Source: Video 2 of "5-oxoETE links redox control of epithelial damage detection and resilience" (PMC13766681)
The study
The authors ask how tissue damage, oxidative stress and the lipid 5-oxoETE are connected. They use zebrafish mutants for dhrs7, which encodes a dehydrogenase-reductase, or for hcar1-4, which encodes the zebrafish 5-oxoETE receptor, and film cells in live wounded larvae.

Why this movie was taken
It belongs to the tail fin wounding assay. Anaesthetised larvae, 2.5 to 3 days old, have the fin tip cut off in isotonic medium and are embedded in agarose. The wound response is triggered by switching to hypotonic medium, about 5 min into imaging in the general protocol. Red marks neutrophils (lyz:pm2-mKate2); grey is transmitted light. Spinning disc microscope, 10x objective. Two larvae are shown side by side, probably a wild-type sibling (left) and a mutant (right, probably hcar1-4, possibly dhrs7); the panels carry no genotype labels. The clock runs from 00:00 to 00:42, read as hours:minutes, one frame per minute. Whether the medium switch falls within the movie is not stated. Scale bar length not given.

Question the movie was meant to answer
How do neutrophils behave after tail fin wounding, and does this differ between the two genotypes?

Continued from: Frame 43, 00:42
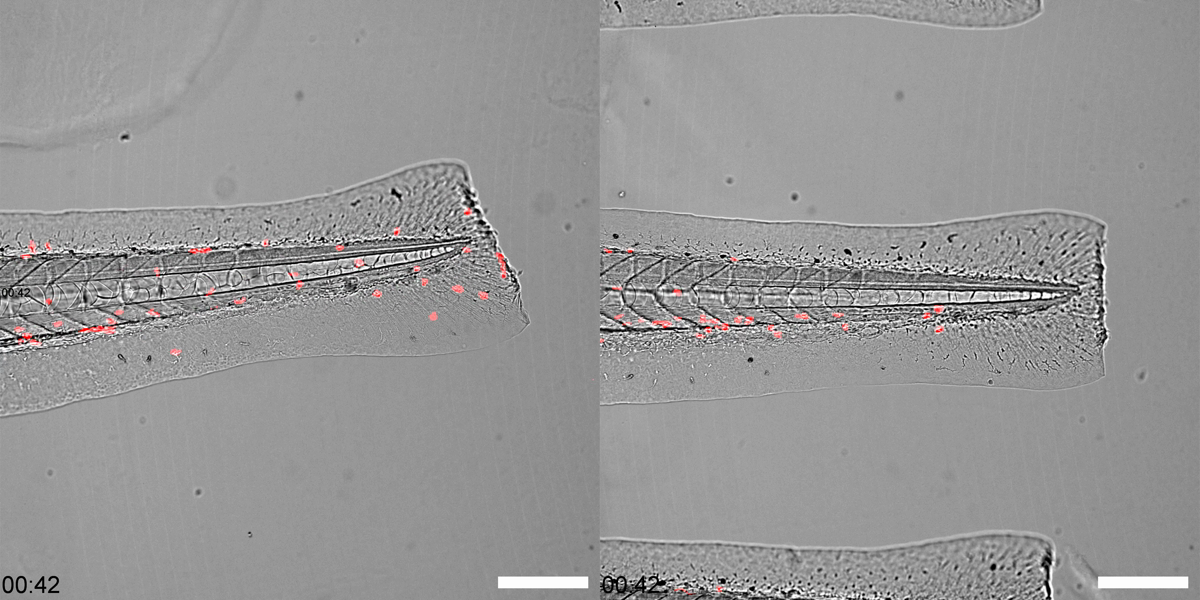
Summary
The wounded fin probably turns osmotic stress into a lipid signal that guides neutrophils to the cut. In earlier work, hypotonic water swells wound cells, cPLA2 releases arachidonic acid, and products such as 5-oxoETE attract neutrophils. None of these molecules is visible here.

At 00:00–00:04, the presumed wild type's neutrophils crawl without common direction. A transmitted-light and focus change at 00:05, which falls at the same minute in the study's other wound movies, probably marks the medium switch. By 00:07 both tails extend and both cuts curve inward. By 00:11 both margins have thickened, and the bristles that projected past them, probably bare actinotrichia, are no longer visible; in the presumed mutant the middle of the edge clearly advances. Tissue movement then subsides.

In the presumed wild type, a tailward bias appears around 00:11 and is clear near the wound by 00:23. The first neutrophil reaches the margin by 00:29, a dorsal cell by about 00:40, and several occupy the middle of the cut at 00:42 while others follow. In the presumed mutant, a few neutrophils crawl locally, but most barely move and none reaches the cut by 00:42.

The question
The movie answers this partly. Neutrophil behaviour in the presumed wild type is clear: undirected crawling (00:00–00:07) gives way to directed but uneven recruitment (00:11–00:23), then arrival along the cut (00:29–00:42). The presumed mutant's margin stays empty, most plainly at 00:35 and 00:42.

The larvae therefore differ, as impaired 5-oxoETE sensing would predict, but genotype is not established as the cause. The panels are unlabelled and each condition has one analysable larva. A companion movie carries dhrs7 labels, which makes hcar1-4 the likelier mutant here. The mutant's neutrophils start farther away as a group, yet wild-type cells starting as far from the cut as its outliers cross most of the distance, so distance alone is not enough. Low motility could contribute: the mutant's cells are already quiet before 00:05. Such quietness is not unique to mutants, since in the companion movie most neutrophils of a labelled wild-type larva also barely move, although its foremost cell reaches the cut by 00:23. Recruitment after 00:42 is also possible.

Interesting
First, the presumed mutant's epithelium still contracts, advances over its bristles and thickens at the cut (00:07–00:11) although neutrophils do not arrive. Tissue closure and leukocyte guidance may be separable. I am fairly sure of the tissue change, less of its cause. Imaging myosin, nuclear swelling and neutrophils together in genotyped larvae, with and without isotonic medium, would test this.

Second, wild-type neutrophils respond unequally and at different times: the forward ventral fin cell stays nearly still from 00:11 to 00:29, crawls tailward until about 00:38, then stops, while a dorsal fin cell retreats by 00:41–00:42. A slowly spreading signal or differing receptor levels could explain this. The behaviour is clear, the explanation speculative. Tracking cells with receptor and calcium or PI3K reporters against distance from the cut could separate them.

Third, arrivals sit along the cut without obvious swarming, although ventral cells tighten at 00:42. An extended source may favour dispersal, or swarming may come later. My confidence is low to moderate. Longer imaging, point versus line wounds and LTB4 blockade would help.

